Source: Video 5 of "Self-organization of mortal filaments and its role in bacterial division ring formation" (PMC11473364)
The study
The authors combine computer simulations of treadmilling filaments (adding subunits at one end, losing them at the other) with imaging of the bacterial division protein FtsZ, in purified form and in living bacteria, to study how many such filaments behave together.

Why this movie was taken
It is the experimental recording of wild-type FtsZ to be compared with the simulations; a separate movie shows a mutant, L169R, with reduced GTPase activity. There are no cells: purified E. coli FtsZ is reconstituted on a flat supported lipid bilayer and imaged by high-speed atomic force microscopy, a scanning-probe method that needs no fluorescent label. Single panel. The cyan is a single false colour; brightness presumably follows surface height, though the text does not say so, and it does not encode filament orientation. The printed clock (min:s) runs from 00:00 to 12:52, about 1.6 s per distinct image (calculated from the frame count). Many video frames are repeats. Scale bar 500 nm.

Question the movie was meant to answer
How do the amount, arrangement and orientation of FtsZ filaments on the membrane behave over time, if they change at all?

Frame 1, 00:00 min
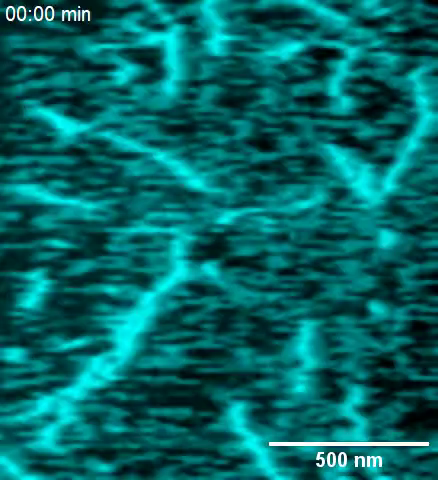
FtsZ, the bacterial relative of tubulin, polymerises head to tail with bound GTP into polar filaments. GTP hydrolysis weakens the bonds between subunits, so a filament can gain subunits at one end and lose them at the other. It treadmills: the polymer's position advances while each subunit stays put until it leaves. In *E. coli*, FtsA and ZipA tether such filaments to the membrane, where they form the division ring; here some tether, not named in the background, presumably holds purified FtsZ to the flat bilayer. Without a cell wall, curvature or other ring proteins to guide them, the filaments can organise only through turnover and contact with one another. The experiment asks what that produces.

At the start, FtsZ covers the membrane sparsely. Most assemblies are separate, roughly 100–600 nm long, and point in many directions, with no shared alignment. Some meet at angles, including one V-shaped pair. One assembly, about 700 nm long, is thicker and splits into strands at its lower end, so it is probably several filaments associated laterally, though the probe tip broadens apparent width. The fine streaks between filaments are probably mostly scan noise, perhaps with brief contacts from mobile short oligomers. A single frame cannot reveal polarity or treadmilling.

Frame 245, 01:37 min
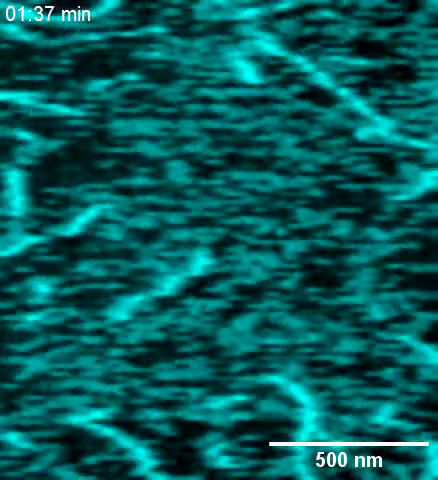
FtsZ filaments on the membrane are highly mobile and have not yet built a lasting network. The arrangement does not take 16 s to change: successive images under 2 s apart already show almost unrelated sets of filaments, and only an occasional assembly can be followed for a few images. The thick, splayed bundle was probably still there at 00:01, and one bent filament stayed near the same place from 00:19 to 00:24. Occupancy rose and fell: more filament lay on the membrane between about 00:48 and 01:21, yet the membrane is sparse again now. Directions remain mixed, so neither net accumulation nor shared alignment has emerged.

This is too fast for end turnover alone. At the roughly 40 nm per second used for FtsZ in related work (PMC10709145), treadmilling would move an end about 65 nm between images, and a 400 nm filament would need about 10 s to travel its own length. Whole filaments must therefore also slide or swing sideways, attach or detach, or the sample must drift. Earlier high-speed AFM likewise saw wild-type filaments pass rapidly in and out of view at low density (PMC10709145). With so much motion, lateral contacts are probably too few or too brief to hold bundles together. Several filaments bend smoothly, showing flexibility or perhaps intrinsic curvature.

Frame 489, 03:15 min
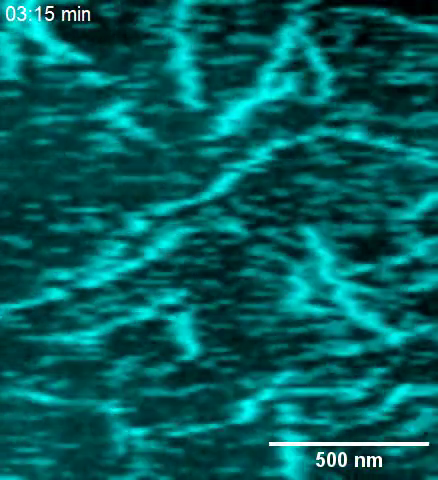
FtsZ holds more polymer on the membrane now than in the sparse view at 01:37, but no lasting gain has been made. Filament was most plentiful around 01:51–02:09 and has since fallen back to about the level of the first minute and a half, so gain and loss are still roughly matched in this small field and the differences between single views are mostly fluctuation. Filaments also arrive from outside it. A broad assembly about 600 nm long, probably a bundle, stood at 02:27 but was absent in the images just before and just after, so lateral association does not yet ensure persistence even for a couple of seconds.

Some filaments now reach about 1 µm, perhaps through net growth or end-to-end joining, and several on the left run roughly parallel, close enough for lateral contact. This is at most local, provisional alignment: steep filaments were more common around 02:09, and others still cross or meet at angles. One possible sorting mechanism is that a filament whose growing end is blocked by a neighbour keeps losing subunits behind and shrinks away, while aligned ones survive; no such event can be followed here.

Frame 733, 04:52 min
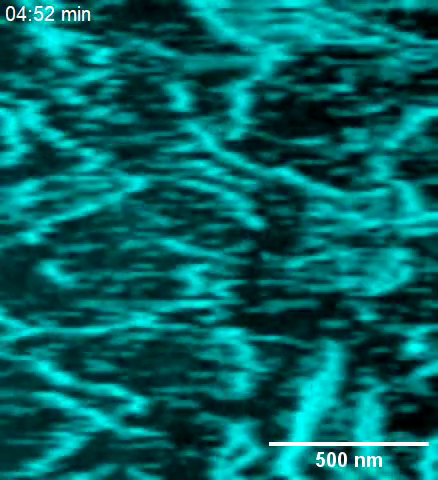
FtsZ became more crowded and then partly thinned again, while individual arrangements kept dissolving within seconds. The near-parallel filaments seen at 03:15 were already unrecognisable in the next image. Filament on the membrane was most plentiful around 04:00–04:20, when steep assemblies dominated and then a converging array stood in the upper field at 04:17–04:20; it has since declined, though the membrane remains somewhat fuller than at 03:15.

Some groups now outlast their members. Three or four inclined, gently curved filaments lay side by side toward the lower right from 03:29 to 03:32, and steep side-by-side filaments or bundles have recurred in the lower right from about 04:46 until now, although their shapes changed from image to image. Lateral contact may therefore hold a local direction for several seconds while the filaments carrying it move or are exchanged. Elsewhere orientations are mixed, with many crossings.

Much of the remaining polymer looks short and broken, which may mean fragmentation or filaments moving during the scan. A ring-like assembly about 150 nm across appeared at 04:03 but not in the images on either side. It could be a strongly curved filament, but a single image cannot show whether it was one closed polymer.

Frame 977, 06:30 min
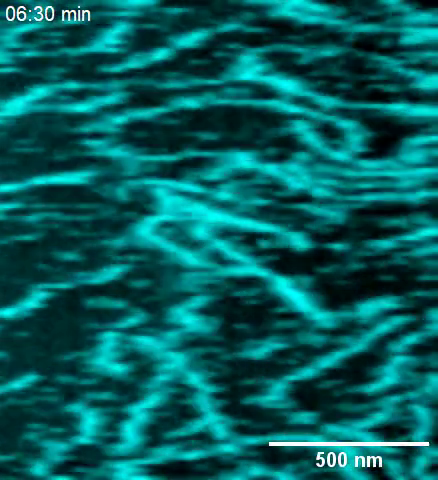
FtsZ is now forming longer filaments that associate and bend in groups, so lateral contact has begun to shape the population, though most individual arrangements still change within a few seconds. From 05:05 to 05:10, several filaments ran side by side down the right of the field, and at 05:08 some could be traced through one shared bend for more than 1 µm. The group kept its place over these images while its strands shifted, so neighbours were probably steering one another. It was unrecognisable by 05:24, and steep filaments converged at 05:42.

From about 05:35, and clearly from 05:58 up to the present, shallow filaments dominate much of the upper field, sometimes as low arches such as the one at 06:04. Shared direction here outlasts particular filaments, perhaps because new or moving filaments follow existing ones. Alignment remains partial, since the lower half is mixed, and line-by-line scanning may favour shallow filaments. No net rise in polymer is evident since 04:52. A splayed, star-like junction stood in mid-field at 06:14 and perhaps 06:16, then was lost by 06:17; the branched assembly standing there now was absent in the preceding view and is probably a new encounter, so branching contacts are brief too.

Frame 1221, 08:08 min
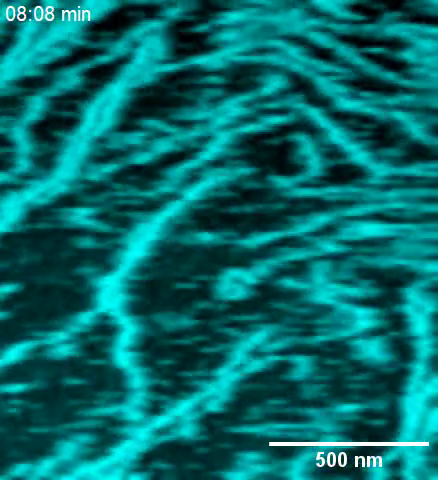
FtsZ has passed through a crowded, bundled phase and has begun to share a direction. From about 06:40 filaments tended to rise on the upper left and descend on the upper right, an arch that held for some 40 s while its members changed. Steep multi-filament bundles, some near 1 µm long, then stood beneath it in views from 07:05 to 07:31. Coverage peaked at about 07:15–07:40 and has since fallen, although images were also softer at the peak, so a broadened probe tip may have exaggerated it.

Around 07:27 the balance changed: filaments rising toward the upper right came to outnumber those falling by nearly three to one, and this bias has held until now through the band that arched across the top and down the right side at 07:34–07:39, the fan at 07:44 and the many-stranded bundle at 07:52. Some bundles lasted several seconds, longer than the single filaments seen earlier. Higher density probably gives more neighbour contacts, favouring joint alignment over crossing.

Steep bundles show that shallow direction was not a fixed rule. The recurring arch may be a curved stream shaped by filament curvature; in other reconstitutions FtsZ forms rotating, ring-like swirls, but no circulation can be established here. Bundles currently branch and leave open membrane between them, so order is still incomplete.

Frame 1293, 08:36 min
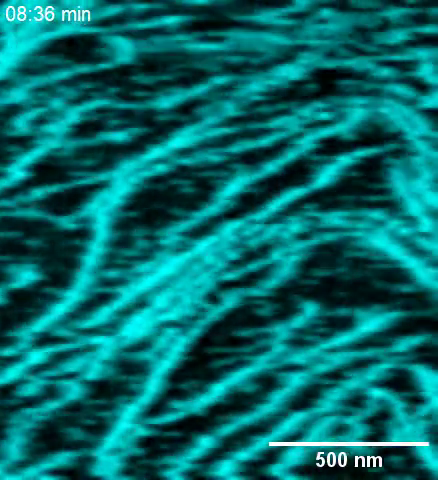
FtsZ is filling in and tightening a diagonal direction that was already favoured before this interval. At 08:08, branching bundles left open membrane on the lower left; now that region is filled, and neighbouring filaments run side by side along the diagonal, turning over together into arches on the right. The bias toward filaments rising to the upper right has been much the same since about 07:27. What has grown is how continuously they lie side by side: patches of mixed direction, including a tangle of loops on the upper left, remained until about 08:22, and from 08:27 the diagonal spans most of the field.

Particular filaments still change from one image to the next, so direction clearly outlasts the arrangements carrying it. That persistence gives slow sorting time to work: a 400 nm filament treadmilling at about 40 nm per second (PMC10709145) would take about 10 s to shrink away if its growing end were blocked, and the shared direction has lasted far longer. Selective survival of aligned filaments therefore fits, but lateral attraction or steric packing could also do it.

Nested arches recur on the lower right from 08:17, strengthening the curved-stream idea and perhaps reflecting filament curvature. Rotation and filament polarity remain unresolved.

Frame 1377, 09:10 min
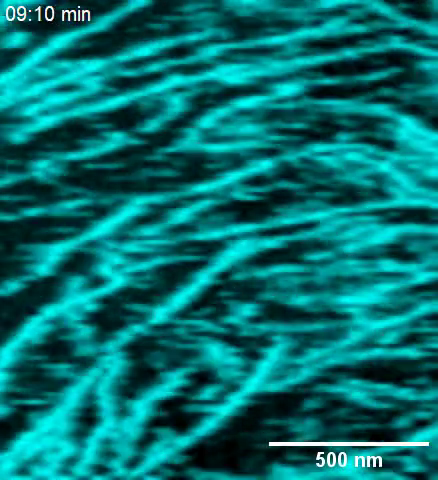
FtsZ now keeps a shared arched course while continually rearranging the bundles that form it. From 08:36 to 09:10, filaments run mostly steeply at lower left, flatten towards the upper right and often bend down at the right edge. This position-dependent direction has survived repeated remodelling, strengthening the curved-stream idea.

Bundling itself is reversible. A broad bundle lay at upper left at 08:48, and two thick bundles converged at lower left at 08:54. By 08:59 the lower-left pair had broken up, leaving open membrane, and by 09:10 filaments had largely refilled it along a similar diagonal. Permanent cross-linking therefore looks unlikely to be what holds the order. Break-up within about 5 s is also too quick for end shrinkage alone, which at about 40 nm per second would remove only some 200 nm. Sideways fluctuation of weakly held filaments fits better: earlier high-speed AFM saw wild-type neighbours fluctuate laterally without forming stable contacts (PMC10709145). Neighbours may still guide whatever moves or grows back.

Coverage has crept up by roughly a tenth since 08:36, so FtsZ is still being added slowly. Small loops at 08:41 were gone by 08:48, and the lower right remains less ordered. Circulation still cannot be established.

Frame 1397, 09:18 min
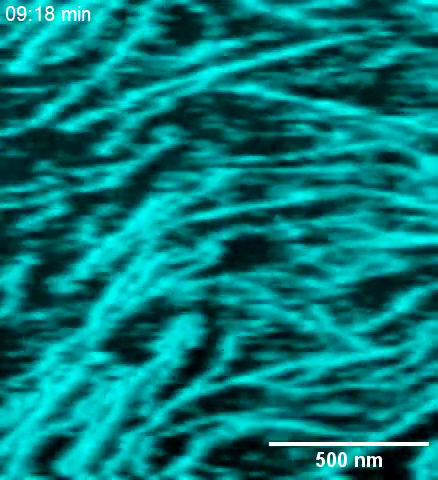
FtsZ gathers its steep lower-left filaments into broader bundles while keeping the arched course. At 09:13 this region was patchy. A blunt-ended, multi-strand bundle stood there by 09:15, and by 09:16 and 09:18 several broad bundles lay side by side, splaying into thinner filaments that flatten toward the right. Arched filaments now also run through the lower right, which was largely open at 09:12–09:13, although a few still cross the common direction.

Much of the pattern changes between images under 2 s apart. At about 40 nm per second (PMC10709145), treadmilling would move an end only some 65 nm in that time, so it can hardly replace whole filaments; sideways movement, sliding, detachment or drift must contribute to what is seen from image to image. The blunt bundle end lies about 140 nm farther up the diagonal at 09:18 than at 09:16, but it lay lower at 09:16 than at 09:15, and it may not be the same bundle each time, so it does not demonstrate steady growth.

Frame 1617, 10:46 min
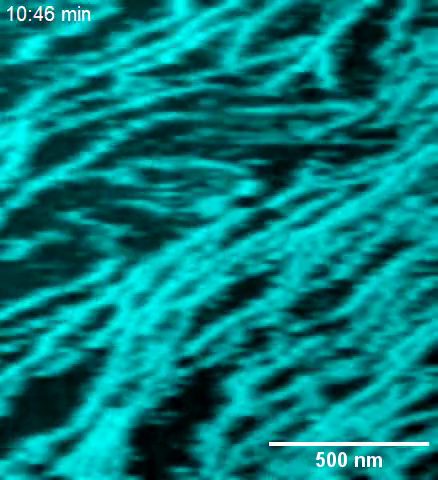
FtsZ is packing into a denser, more uniformly aligned array, mainly in the lower right half of the field. At 09:32 a descending band still cut across the common direction near the top. By 09:47 most filaments rose toward the upper right, and from 10:17 closely packed bundles filled much of the lower half. They now form a broad diagonal stream more than 1 µm long, although its strands and gaps rearranged between views.

The right side has largely lost its downward bend, so the arched course I thought was position-dependent was not fixed: the array either reoriented or drifted through the field. Growing order with continued remodelling fits crowding plus loss of misaligned filaments, while lateral attraction could explain the tight packing beside open membrane. The upper left remains sparser, with some arched filaments and short, disordered pieces, so the order is uneven. Parallel filaments may still have opposite polarity, which these images cannot show.

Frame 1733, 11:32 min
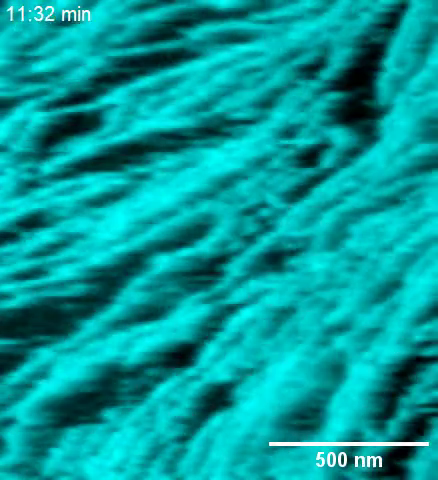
FtsZ now appears as a nearly continuous aligned sheet, but the apparent filling did not happen gradually. Between consecutive images at 10:48 and 10:49, less than 2 s apart, the covered fraction jumped by about two fifths across the whole field, while fine detail became markedly softer and the pattern bore no resemblance to the one before. Assembly or recruitment could hardly do this everywhere at once, so a blunter probe tip, altered scanning contrast or a shift of the field probably accounts for most of it. What can be trusted is the slower rise before the jump, and that coverage has not risen further since; if anything it has eased slightly.

Alignment does not depend on the jump. Nearly all inclined filaments already rose toward the upper right by 10:46, and from 10:49 to 11:32 that direction holds across the field, steeper at lower right and shallower at upper left, so the order is a gentle fan. At high density, neighbours probably leave little room for crossing filaments, making alignment self-sustaining. The sheet is not frozen: elongated gaps open and close between bundles, and a cleft at upper right and gaps at lower left are open now. Bundles therefore still separate or lose filaments while the shared direction survives, although successive images resemble each other more than before.

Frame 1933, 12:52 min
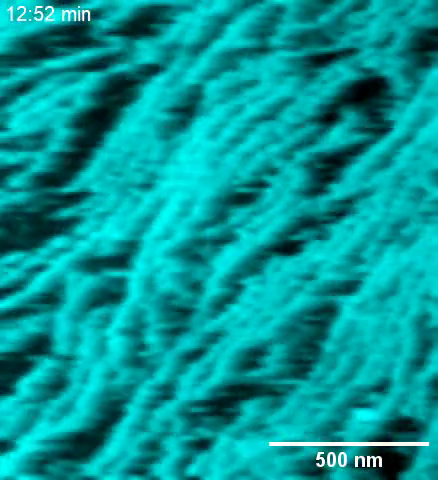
FtsZ keeps its aligned sheet to the end of the recording, while gaps repeatedly open and close within it. The left side is the looser part. Open membrane a few hundred nanometres across appeared at lower left by 12:14, stood along the left from about 12:20 to 12:30, had largely closed by 12:33, and came back between bundles at 12:38 and 12:48. At 12:25 sparse filaments bent around the gap edge or crossed the common direction, whereas the lower right stayed packed throughout. This supports the idea that crowded neighbours impose direction: filaments curve and cross where neighbours are lost, and lie parallel again when density returns. Each closure could come from fresh assembly, lateral movement or drift, so this is continual local loosening and refilling, not one repair event.

The fan is not fixed. The average direction has become steeper, from about 25° to about 35° from the fast-scan direction, most visibly at left centre. Coverage shows no further clear rise, so gain and loss may now be nearly balanced, though softened images hide single filaments.

Overall, wild-type FtsZ went from sparse, mixed filaments to a dense, aligned but continually remodelling array. Treadmilling with loss of misaligned filaments fits the slow growth of order, but neither polarity nor selective shrinkage was seen directly.

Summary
FtsZ joins head to tail into polar filaments, and GTP hydrolysis weakens subunit bonds, allowing treadmilling. On this flat membrane, filaments organise without cell shape or a division ring to guide them. At 00:00, FtsZ formed sparse, separate assemblies pointing in many directions, and images under 2 s apart already showed almost different sets of filaments, too fast for treadmilling alone. Polymer fluctuated without lasting gain until about 03:15. By 04:52 the membrane was somewhat fuller but still mixed. Between 05:05 and 07:30, filaments ran, bent and bundled together, forming an arch from about 06:40 and a crowded phase at 07:15–07:40. From about 07:27 most inclined filaments rose along one diagonal, which was more continuous by 08:36. Through 09:18 they followed an arched course while bundles formed and broke up, and by 10:46 the array was denser and straighter. A sudden apparent filling at 10:49 was probably mostly an imaging change. To 12:52 the sheet stayed aligned, with gaps opening and closing. Crowding, with loss or reorientation of misaligned filaments, probably explains the order.

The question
The movie answers the descriptive question well for this field: wild-type FtsZ increases on the membrane, shifts from isolated filaments to bundles and then a packed array, and develops a shared direction. The frames at 00:00, 04:52, 08:36 and 10:46 show this course. The rise was uneven, with a temporary peak around 07:15–07:40, and the jump at 10:49 occurred between two consecutive images with a loss of sharpness, so the final coverage should not be taken at face value. Alignment was nearly complete before that jump. Order never froze, since bundles and gaps kept rearranging; in the separate L169R movie, by contrast, the main bundles stay recognisable for many seconds. The mechanism is answered only partly. Filament polarity, treadmilling and selective shrinkage were not resolved, drift cannot be excluded, and this movie alone cannot show that GTPase activity is required.

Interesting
1. FtsZ direction far outlasts its filaments: arrangements changed between images under 2 s apart, yet the diagonal lasted from about 07:27 to the end. Rapid motion and slow sorting probably act together. I am confident of the persistence, less of the cause. Tracking filament ends, with fiducials to correct drift, would test it. L169R is not a clean test of GTPase activity, because it also straightens and stiffens filaments and was reported to strengthen lateral interactions (PMC10709145).

2. FtsZ arches were common at 08:36 and 09:18 but largely straightened by 10:46, before the imaging change. Crowding may override curvature: earlier high-speed AFM found that wild-type curvature falls about twofold as density rises (PMC10709145). Drift could still have brought in a straighter region, so confidence is moderate. Measuring curvature at several fixed FtsZ concentrations over a wider field would test it.

3. Gaps in the packed sheet open and close repeatedly, mainly on its looser left side, and filaments bend or cross at a gap and lie parallel once it fills. Neighbours may thus guide local refilling. I am confident of the recurrence, but unsure whether assembly, sideways movement or drift closes the gaps. Clearing a small patch with the probe, with and without free FtsZ in solution, could separate these.

